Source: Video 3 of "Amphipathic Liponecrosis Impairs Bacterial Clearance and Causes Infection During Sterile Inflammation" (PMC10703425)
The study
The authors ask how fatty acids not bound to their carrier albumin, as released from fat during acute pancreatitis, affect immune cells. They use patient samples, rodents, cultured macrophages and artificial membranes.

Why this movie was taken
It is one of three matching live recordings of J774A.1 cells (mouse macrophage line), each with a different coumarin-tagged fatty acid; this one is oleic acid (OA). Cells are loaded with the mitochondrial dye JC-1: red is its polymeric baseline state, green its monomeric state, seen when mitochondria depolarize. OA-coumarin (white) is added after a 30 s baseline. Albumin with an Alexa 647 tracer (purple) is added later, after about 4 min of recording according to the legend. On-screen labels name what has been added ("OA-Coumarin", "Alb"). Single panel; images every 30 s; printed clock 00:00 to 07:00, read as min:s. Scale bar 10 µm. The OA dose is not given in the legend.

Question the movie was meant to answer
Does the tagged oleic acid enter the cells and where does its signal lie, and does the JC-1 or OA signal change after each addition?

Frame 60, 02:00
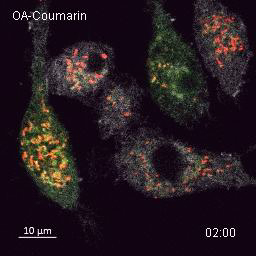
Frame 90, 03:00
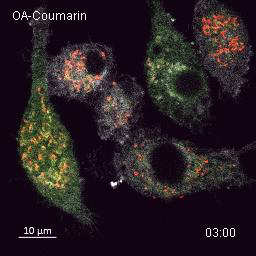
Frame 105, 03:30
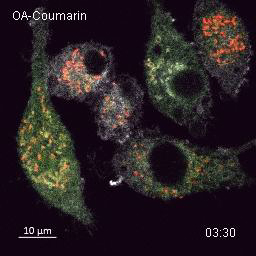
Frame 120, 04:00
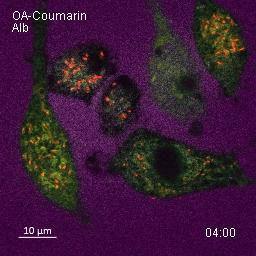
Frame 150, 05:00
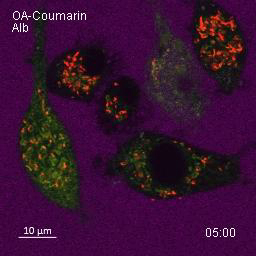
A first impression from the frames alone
The longer a cell was depolarized before albumin, the less it recovers. Frames: the four responders enter depolarization in the order upper central (mostly by 01:30), left (01:30 to 03:00), large lower (clear by 03:30) and upper right (03:30 to 04:00). Recovery runs in the reverse order: upper right regains polymer by 04:30, large lower by about 06:00, left not by 07:00, and upper central admits albumin and loses its polymer. Inference: reversibility may depend on time spent depolarized, as if damage becomes fixed after one to two minutes, rather than on whether OA is removed. If so, albumin would have a short rescue window in each cell. The sample is four cells, and intrinsic fragility could set both early onset and poor recovery.

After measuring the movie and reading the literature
Early-failing macrophages tend to recover less after albumin
In two films, macrophages whose mitochondria failed sooner after a fatty acid tended to recover less once albumin removed it, but the link changes with the way recovery is scored, and three linoleic acid cells recovered well after 1.8 to 2.3 minutes of failure, so neither a short rescue window nor time as the cause is shown.

Albumin strips free fatty acid from cells, and the source paper shows that on average this lets mitochondria repolarize. Does a macrophage lose that option after one or two minutes of depolarization? The decisive test, albumin at varied times, is not in these files, and time depolarized was never set independently of how sensitive each cell is.

In the oleic acid movie two cells depolarized early (1.30 and 1.67 min) and two late (3.25 and 3.39 min). The earliest is not a recovery case: it had lost its polymer before albumin came and held albumin-range signal from the first albumin image. Of the three that can be scored, the early left cell regained 0.25 of its baseline red/green ratio, the late two 0.74 and 0.86. The order of the late two cannot be resolved. The left cell lost its coumarin as fast as its neighbours, so visible removal of oleic acid was not sufficient within three minutes.

The linoleic acid movie was the test. My first measurement suggested that all six albumin-excluding cells recovered; it was contaminated by purple medium, and I withdraw it. With masks that follow each cell, those depolarized 1.76, 1.84 and 2.26 min regained 0.69, 0.64 and 0.67 of baseline, while those depolarized 2.21, 2.33 and 2.43 min regained 0.42, 0.33 and 0.23. So 3 of 6 recovered well past a supposed one-to-two-minute limit, yet the trend is in the first reader's direction (rank correlation -0.83 to -0.94, exact p 0.017-0.058). Peak depth predicted this less well.

The trend depends on scoring. Final absolute red/green does not clearly follow duration (0 of 9 scorings significant), nor does green relative to baseline. Starting red/green ratio predicts fractional recovery as well as duration does (-0.83 each). Early depolarizers may simply be cells that began with more polymer and ended near a common level.

I therefore favour a shared cell trait, severity of response or starting dye state, that gives both early onset and poor recovery (about 0.55), over duration as the cause (about 0.25). Supplementary Figure 6A is compatible: 30 uM linoleic acid reversed fully and 40 uM partly with the same addition times. Oleate-treated permeabilized kidney tubules recovered fully when albumin came after 200 s (PMC3984175), though at 1 uM.

Seen: onset, fractional recovery and albumin entry in 11 responding cells of two fields; the earliest is permeable in 2 of 2. Untested: cause and mechanism. The paper plots averages only, so the cell-by-cell link is what is left as new.

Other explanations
1. Duration itself limits recovery, graded and without a 1-2 min cutoff. FOR: fractional recovery falls with duration in Video 2; absolute residual green at 6-7 min ranks perfectly with duration (1.0, exact p=0.003; depth 0.77), and pooled over 9 cells duration gives -0.95 against -0.73 for depth (movies mixed, many scorings tried). L stayed green although its coumarin cleared like its neighbours' (blue 42>11>3), so visible OA removal is not sufficient. AGAINST: absolute red/green and green over baseline do not follow it; baseline state is as good a predictor. About 0.25. The strict 1-2 min cutoff: 3 of 6 Video 2 cells depolarized 1.76, 1.84 and 2.26 min regained 0.69, 0.64 and 0.67; Lf (2.21 min) 0.42, Top (2.33) 0.33 and BR (2.43) 0.23 did not recover well by 7 min. So a limit near 2.2-2.4 min is not excluded; one below 1.7 min is.
2. JC-1 load or slow dye clearance: high-baseline cells release more monomer. FOR: baseline correlations; L's green still falling at the end. AGAINST: L's red also falls. About 0.12, overlapping the best account.
3. Plasma-membrane rupture before or at albumin addition: best reading for UC and Video 2's right cell only; cannot explain L.
4. Artefact alone (focus shifts, compression, four colours in three channels, falling red). About 0.08; does not remove L against LL/UR.

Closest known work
PMC10703425 (source, passages and figures opened; nearest): same cells, dye and additions; population averages, albumin reversal, dose-dependent incomplete reversal. Left as new: the cell-by-cell link between onset and outcome.
PMC3984175 (passages opened): oleate de-energizes mitochondria in permeabilized kidney tubules; delipidated albumin added 200 s later fully restored potential in every case, and lasting fatty acid excess can lead to permeability transition. Same idea; differs in 1 uM dose, bulk signal and no single cells.
PMC9045865 (passages opened): LA depolarizes endothelial mitochondria and albumin-647 at 180 s reverses it; no per-cell recovery analysis in the passages read.
PMC9313431, PMC6394642 (abstract openings only): glutamate-induced depolarization, a related class; no test of this claim.
Ten searches found no direct match for onset against recovery in fatty-acid-treated macrophages; they cover titles and abstracts only.

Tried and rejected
Corrected on re-checking: my first measure (fixed regions, green minus blue after albumin) made all 6 Video 2 cells look recovered. Those regions took in purple medium as cells shrank and moved (BR most), which pulls the index down. Cell masks that follow the albumin-free area show BR and Top recovered poorly, so 'all six recover' is withdrawn; the rank of 0.54 (p=0.27) for half-times in a check came from that weaker measure.
Also dropped: pixelwise unmixing (negative white); mean red alone (focus shifts: SC 24 to 6 at 01:00); green-minus-blue in permeable cells (false fast recovery of UC and Rt); coumarin uptake as orderer (non-responders UL and SC hold most).
Scorings in Video 2: fractional red/green -0.83 to -0.94 in 9 of 9; absolute red/green -0.26 to -0.71, 0 of 9 significant; green against 04:00 1.0, 0.94, 0.77 by window; green against baseline 0.37, 0.37, 0.20; red brightness fraction -0.60, p=0.24. Green over baseline tracks depth better (0.66-0.83). No correction for multiple scorings. Onset at 25% or 75% of rise leaves -0.83 unchanged. In this movie the 25% threshold gives LL 2.05, UR 2.79.

